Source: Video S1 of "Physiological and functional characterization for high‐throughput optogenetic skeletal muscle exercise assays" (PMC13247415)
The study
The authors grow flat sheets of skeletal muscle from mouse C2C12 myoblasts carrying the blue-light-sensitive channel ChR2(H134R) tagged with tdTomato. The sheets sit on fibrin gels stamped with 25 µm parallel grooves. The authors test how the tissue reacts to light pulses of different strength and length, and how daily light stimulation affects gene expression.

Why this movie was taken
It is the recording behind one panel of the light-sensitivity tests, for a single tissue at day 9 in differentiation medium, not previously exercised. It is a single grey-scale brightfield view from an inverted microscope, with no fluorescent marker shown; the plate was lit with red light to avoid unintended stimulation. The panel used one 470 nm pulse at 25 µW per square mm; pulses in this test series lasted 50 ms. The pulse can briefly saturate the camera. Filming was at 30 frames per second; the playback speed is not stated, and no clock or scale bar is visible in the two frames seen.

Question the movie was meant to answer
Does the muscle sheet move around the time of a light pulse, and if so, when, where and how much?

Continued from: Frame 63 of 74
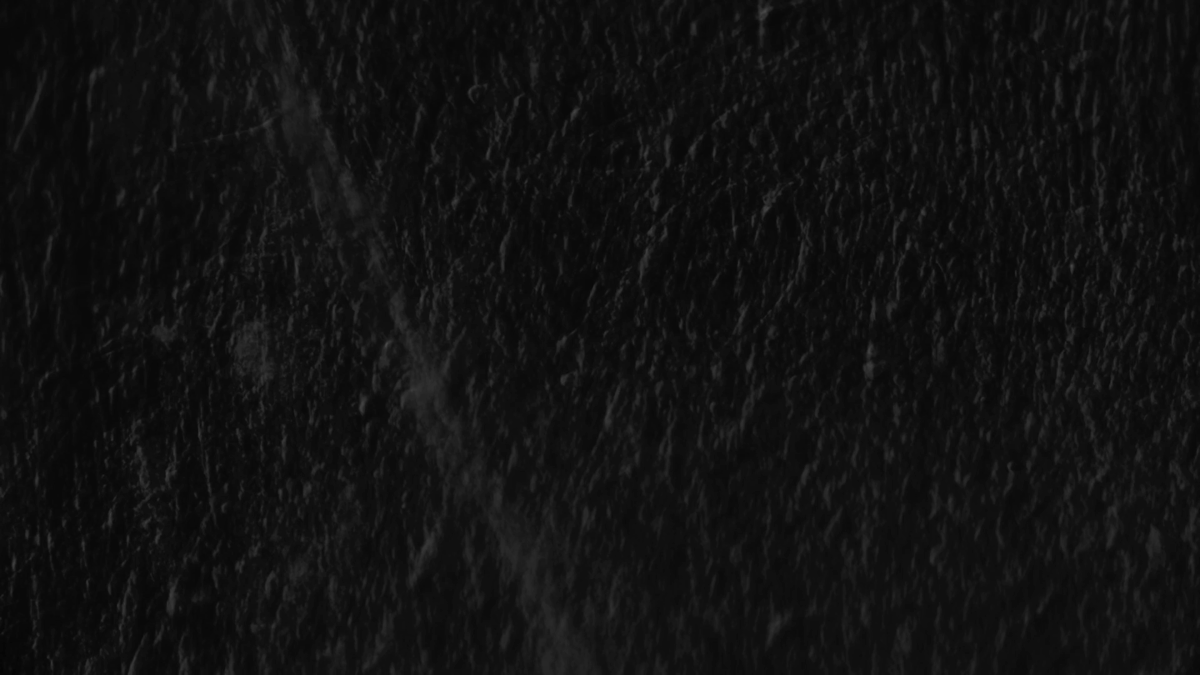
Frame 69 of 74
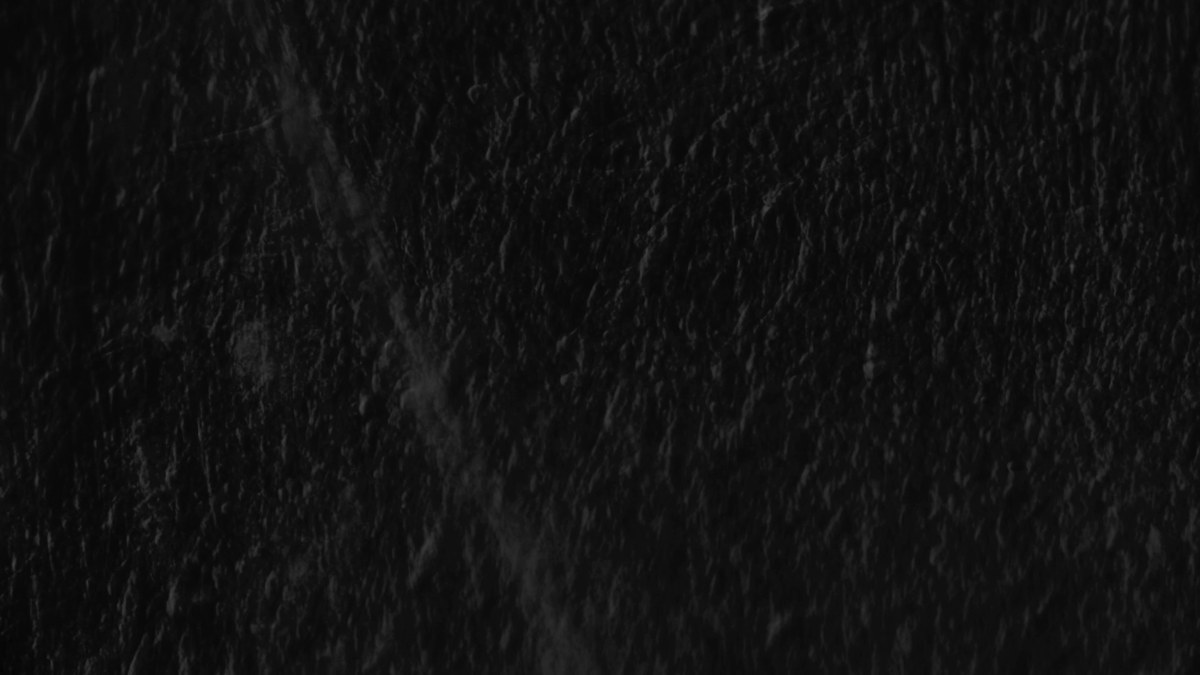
The muscle sheet does not visibly move over these six frames, to about 1.8 s after pulse onset if playback keeps the camera rate. The rounded patch, the small rounded cell, the thin strand crossing the upper part of the oblique band, the myotube edges against the band and the spindle-shaped landmark beyond it all keep their places, with only faint flicker in contrast.

The full rest since about frame 35 now lasts about 1.1 s, with no second flash and no isolated group of fibres seen twitching. The myotubes are therefore probably still repolarised, with SERCA keeping calcium low and few cross-bridges attached, though a steady tension balanced by the fibrin would look the same. This further stillness makes frequent spontaneous beating a little less likely. The uneven, reversible shortening marks the one movement as muscle, but with a single pulse its link to the light rests on timing.

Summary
The C2C12 sheet gave one brief, reversible contraction after one light pulse, most likely an evoked twitch. ChR2 current should depolarise the myotubes; Cav1.1 and RyR1 then release calcium, cross-bridges pull the cells along the fibrin grooves, and SERCA and gel recoil restore length. Only the movement is visible. Times assume 30 frames per second. The sheet was still until the flash at frame 15 (about 0.47 s). Displacement probably began at frame 17, reached about 2% of the field height at frame 18 (0.1 s after onset) and peaked at about 3% in frames 19 to 21 (0.13 to 0.2 s). Recoil started at frame 22, passed half-way between frames 23 and 24, and completed the axial return by frame 26 (0.37 s). A small sideways offset, about an eighth of the peak, then crept back by about frame 35 (0.67 s). After that the tissue rested at its pre-pulse position to the end.

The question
Yes, the sheet moves after the pulse. It is still through frame 14, furthest out at frames 19 to 21, back along the myotube axis by frame 26 and fully settled by about frame 35. The whole field moves the same way, mainly along the myotube axis, but not equally: the shift varies from about 2% to 3.5% of the field height and is smaller along the oblique band than in much of the tissue around it. In the central tissue beyond the band the sheet shortens by about 0.7% along the axis, then recovers; the near side is carried with almost no local shortening. A plate jolt would not give such internal strain. How much in micrometres stays unknown without a scale bar, and the lighting change blurs the exact onset. Repeated video frames probably break up the smooth rise and fall. One pulse ties the twitch to light by timing alone, but in the study's other recording different tissues are quiet before illumination and twitch under it.

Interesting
First, the oblique band follows the pull less than much of the muscle beside it. It may be a crease or strand that stiffens or anchors the fibrin, or that lies at another depth. The pattern is clear, its cause is not. Imaging the gel in depth, or tracking beads in the fibrin, would test it.

Second, the sheet returns by a different path: it swings slightly to the opposite side as the axial recoil ends, then creeps back over about 0.3 s. The movement is measurable and shared by the whole field. Viscoelastic settling of the gel is my best guess, with uneven relaxation among fibres as the alternative. Repeated pulses, with and without myosin blocked, would help.

Third, one pulse gave one twitch with no after-twitches, whereas tissues under constant light in the other recording twitch repeatedly. Sustained ChR2 current may keep re-triggering the fibres, while a brief one lets them repolarise; ChR2(H134R) closes with a time constant of about 20 ms (PMC4475236). I am confident about the visible stillness, less about its cause. Calcium imaging could reveal silent activity, and gel release could reveal resting tension.

